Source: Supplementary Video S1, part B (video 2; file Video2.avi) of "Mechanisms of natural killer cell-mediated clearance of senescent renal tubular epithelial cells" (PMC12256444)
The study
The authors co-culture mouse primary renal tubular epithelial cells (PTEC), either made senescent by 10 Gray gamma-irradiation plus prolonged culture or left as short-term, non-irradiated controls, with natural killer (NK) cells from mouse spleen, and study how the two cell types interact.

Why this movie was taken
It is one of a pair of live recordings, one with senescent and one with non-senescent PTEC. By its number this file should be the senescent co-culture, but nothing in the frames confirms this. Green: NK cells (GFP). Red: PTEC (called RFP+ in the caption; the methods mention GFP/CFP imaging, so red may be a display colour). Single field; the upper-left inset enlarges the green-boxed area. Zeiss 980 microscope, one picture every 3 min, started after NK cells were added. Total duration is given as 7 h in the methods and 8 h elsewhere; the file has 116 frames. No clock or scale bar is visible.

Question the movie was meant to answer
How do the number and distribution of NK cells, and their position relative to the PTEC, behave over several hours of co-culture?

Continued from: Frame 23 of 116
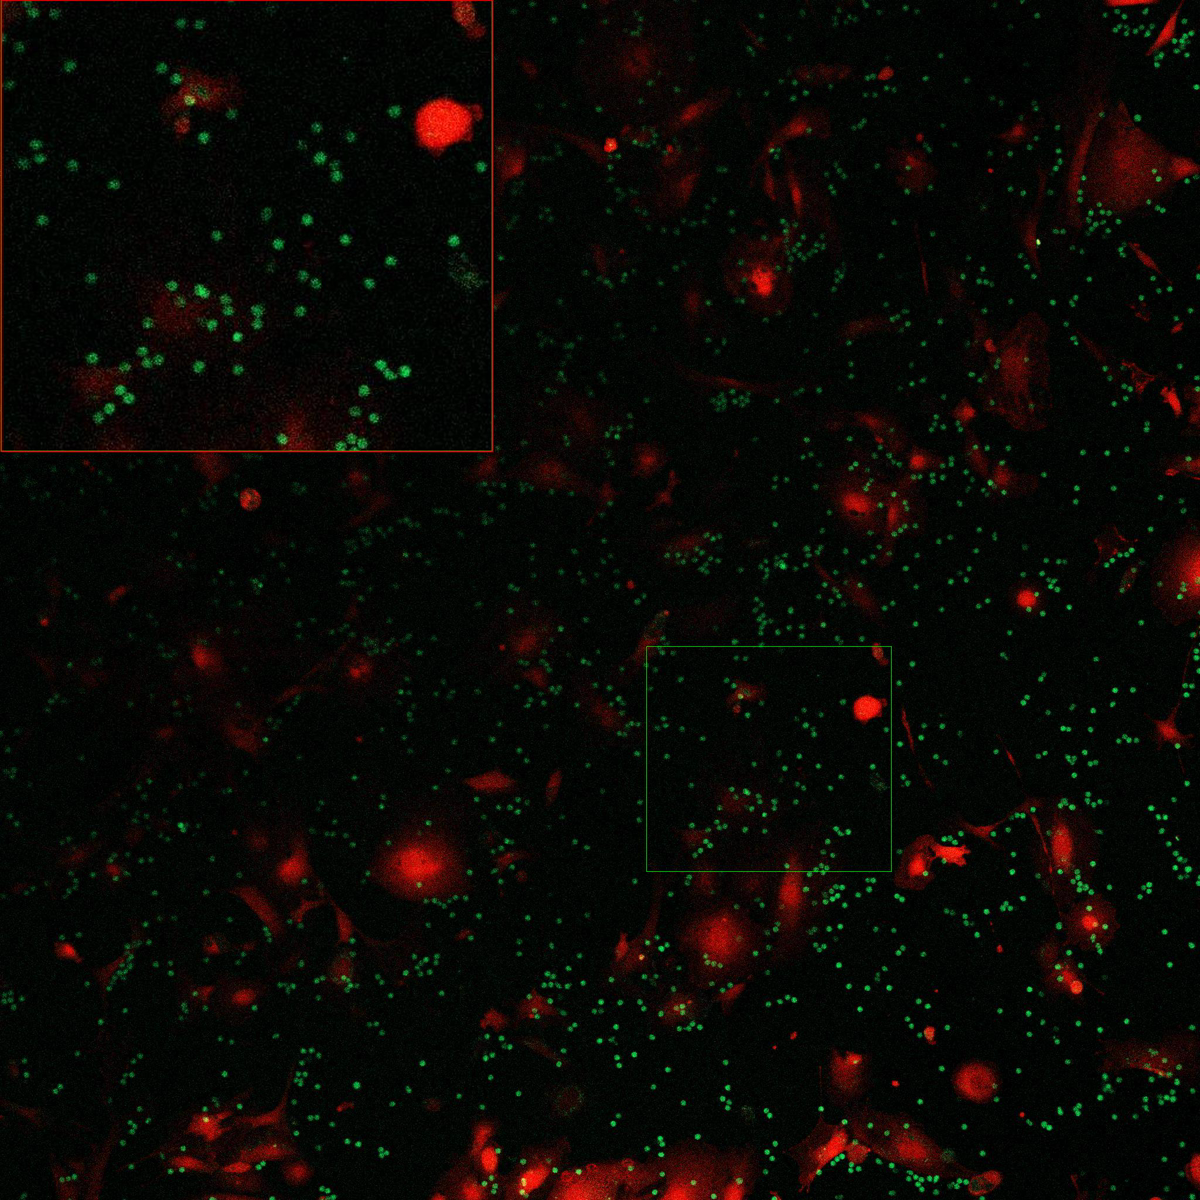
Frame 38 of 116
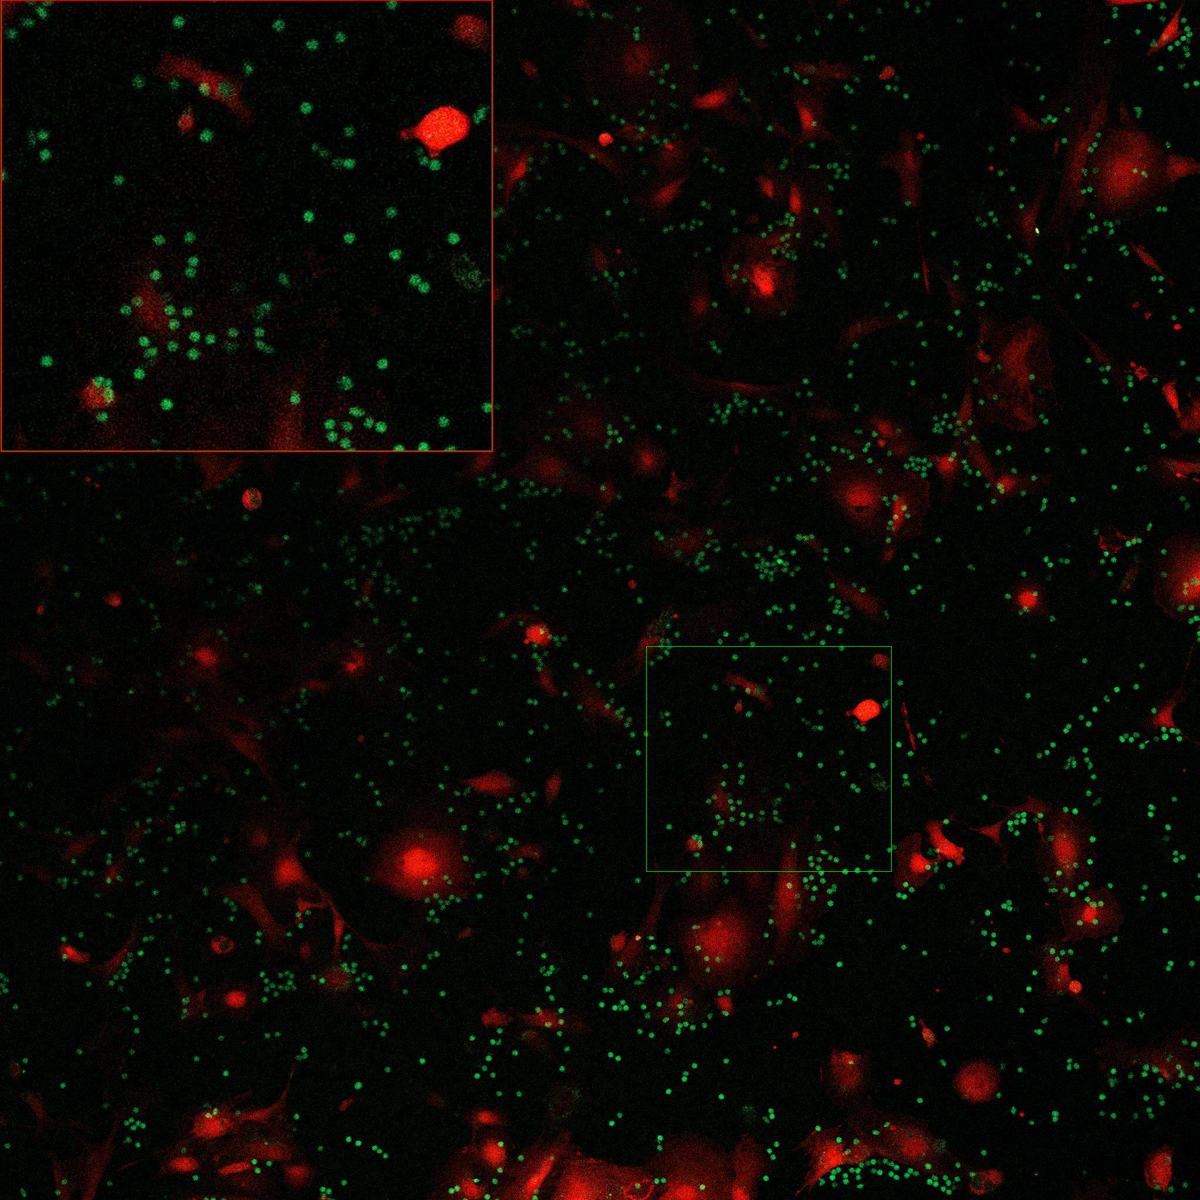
NK cells now keep closer company with some PTEC, and two of those PTEC contract. Across the field NK cells are about 1.4 times as dense over PTEC as on average, whereas they started below average. In the enlarged area, the small PTEC that had compacted and then flattened draws in again over 45 min into a compact, rounded cell, with NK cells beside it during the change and NK signal over it at the end. Outside that area, a broad, faint PTEC likewise becomes compact, brighter and blebbed with NK signal on it. NK-triggered injury could cause this by cytoskeletal contraction and detachment, but PTEC may also round up on their own and then be visited. The small PTEC already recovered once, and neither cell has lysed or lost its signal.

The neighbouring broad PTEC narrows while about a dozen NK cells remain around it, a longer association than earlier. By contrast, the second small PTEC, higher up, stretches into a spindle with one or two NK cells on it, so contact does not always bring contraction.

The bright PTEC extends a knobbed process, and NK cells reach its lower projection late in the interval, so they did not start its remodelling. NK groups also tighten along the lower PTEC layer and on bare substrate, without a clear change in number.

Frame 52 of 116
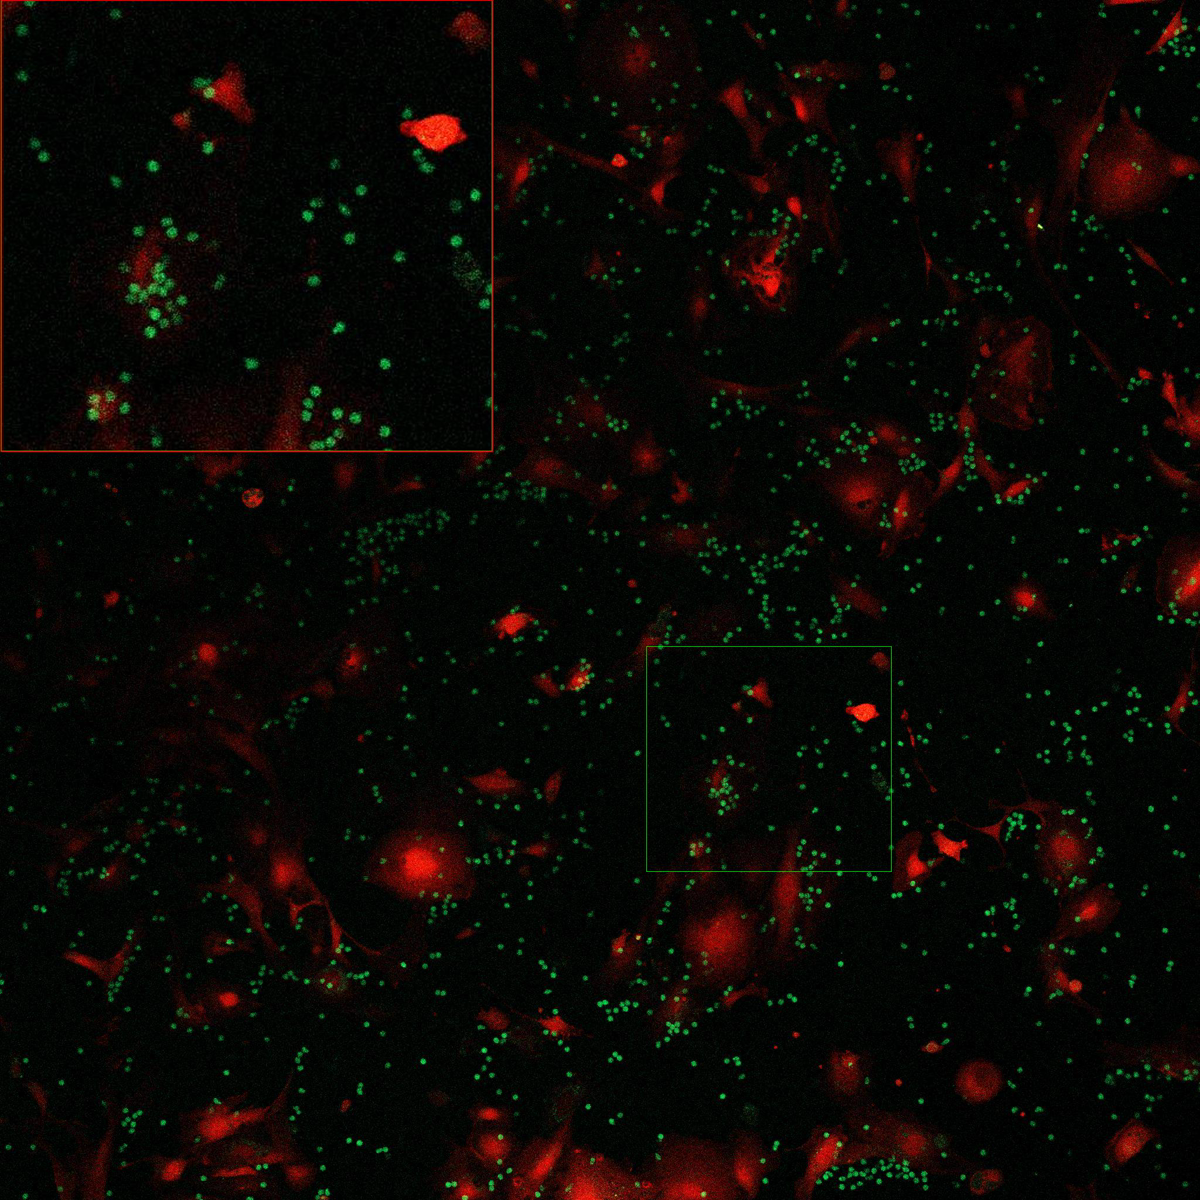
NK cells are now attached to a collapsing PTEC for the first time. Just outside the enlarged area, a broad, faint PTEC with NK cells lined along one edge draws in within about 15 min to a small, bright, jagged body with about eight NK cells on it. The NK cells were in place before the collapse, so lethal or sublethal NK injury is plausible, though nothing here reports perforin, granzyme or caspase activity. A second PTEC below also contracts and roughens with a few NK cells touching it, and a large PTEC crumples into bright folds with NK cells nearby.

In the enlarged area, the loose arm of NK cells trailing from the narrowed, faint PTEC is drawn in, leaving a tight cluster of more than a dozen over its lower end. Retention by adhesion, to the PTEC or to each other, probably explains this better than drift, because the group by the neighbouring thin PTEC tightens and then loosens again. The clustered PTEC stays visible, so killing is not shown there. The upper PTEC that had stretched into a spindle shortens, with an NK cell still on it.

The bright PTEC withdraws its lower projection and thickens a side process, beside whose tip one NK cell settles. Compact NK groups also persist away from obvious PTEC, and overall number does not clearly change.

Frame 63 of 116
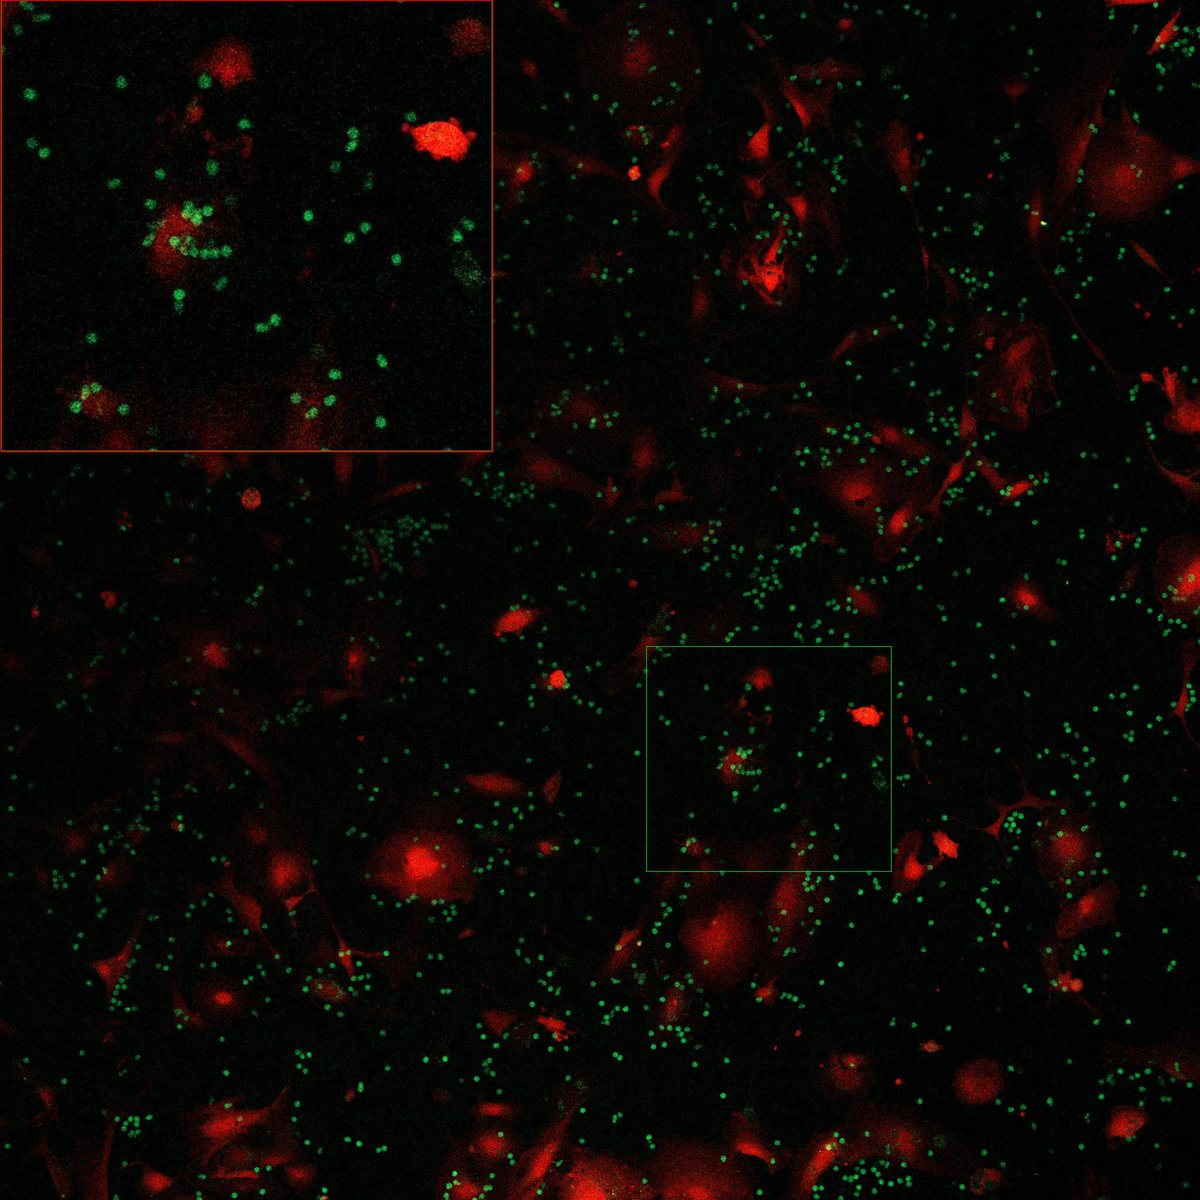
NK cells stay with the clustered PTEC as it contracts, so this association has now outlasted a change in target shape. Over 33 min, that faint cell shortens and draws its body upward, becoming compact and brighter mostly in the last few minutes. More than a dozen NK cells shift with it, several now lined along its flank, which favours adhesion over drift. The contraction follows prolonged contact, so NK-induced cytoskeletal collapse is plausible, but lysis is not shown.

Outside this area, the PTEC that collapsed under NK cells becomes a small, bright, lobed ball with several still attached, and it slides over a fainter small PTEC. The second contracting PTEC turns ragged and blebbed with a few NK cells touching it. Both look more like injury than the smooth rounding seen elsewhere, but their signal is retained.

The small upper PTEC re-stretches, then rounds up late with few NK cells touching it, so sustained crowding is not needed for rounding. Faint strands below it are probably retraction fibres or shed fragments. The bright PTEC sprouts blebs around much of its edge after the NK cells beneath it leave, although one NK cell stays beside its side process throughout.

Visible NK cells now thin out: the field holds about 7% fewer than at the start of this interval.

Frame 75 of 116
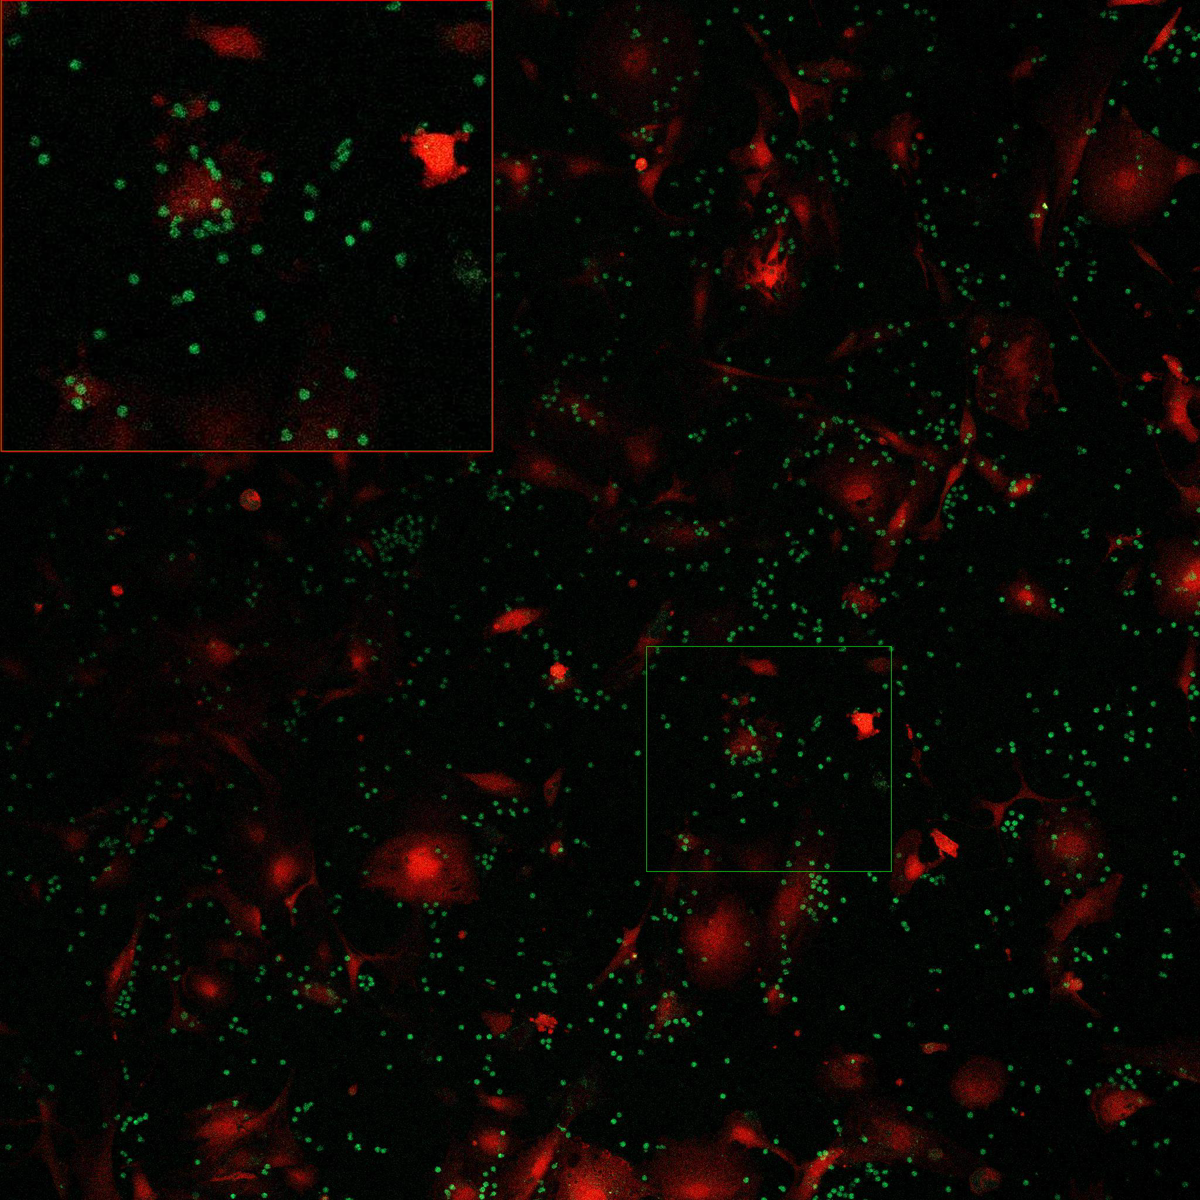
The contracted PTEC beneath the main NK cluster is spreading again, so prolonged NK contact has not committed it to collapse. It stays compact for about 18 min, then flattens over the next 18 min into a broader, fainter cell, probably as adhesion and actin-driven spreading overcome cortical tension. The NK cells stay with it but redistribute from one flank to its edges and surface. Retention without visible lysis fits probing or non-lethal engagement, though delayed killing remains possible. The small PTEC above also re-elongates within the first few minutes, so its late rounding was reversible too.

Outside this area two PTEC do not recover. The one that balled up under NK cells stays a lobed ball with several attached, and the second breaks up into a cluster of rounded lobes. That form fits apoptotic blebbing, though nothing reports caspases.

The bright PTEC changes from a blebbed oval into a tapered body with drawn-out corners and concave sides, which suggests tension between anchored points. One NK cell has stayed at its upper corner throughout and another reaches the opposite corner late, while its signal remains strong.

One persistent group I treated as away from obvious PTEC surrounds a faint RFP-positive strand, so it may sit on a very thin PTEC or its remnant. Visible NK number falls by a further 8%, to about 1,100.

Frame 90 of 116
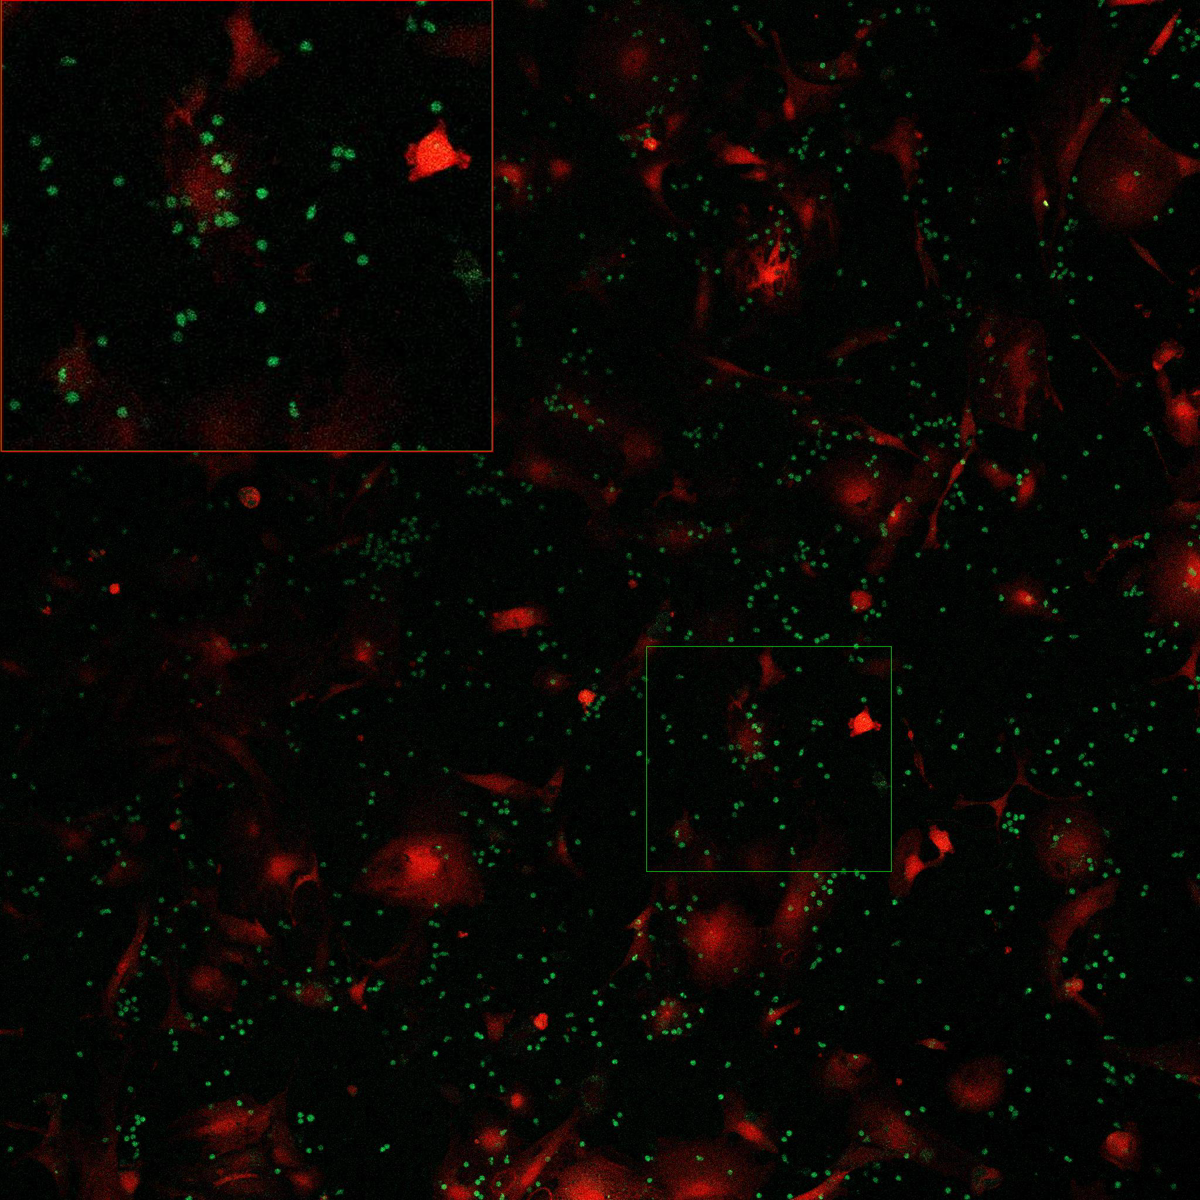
NK cells are becoming fewer while those on the main clustered PTEC hold on. Over 45 min visible number across the field drops by about a sixth. That loss could be death, detachment or departure from the focal plane. Over the clustered PTEC, about a dozen NK cells shift from its lower edge toward its flank and upper part as it narrows, and a faint strand comes to link it with the thin PTEC fragment above. Adhesion combined with crawling would explain their staying together while changing places, though the moving PTEC surface may also carry them.

The small star-shaped PTEC at the lower edge of the enlarged area, the one that balled up under NK signal earlier, spreads out again as its NK group thins from about four cells to one or two. This supports a reversible encounter, although NK departure and spreading need not be causally linked. Outside this area, by contrast, the lobed ball slides off the small PTEC it covered, which reappears flat with an NK cell on it, and about six NK cells stay by the ball. The second lobed PTEC condenses to roughly 60% of its former outline, as a dying cell would. The large, crumpled PTEC does not recover its flat form.

The bright PTEC turns from four-cornered to kite-shaped, with new side blebs, after its corner NK cells leave. Its signal persists.

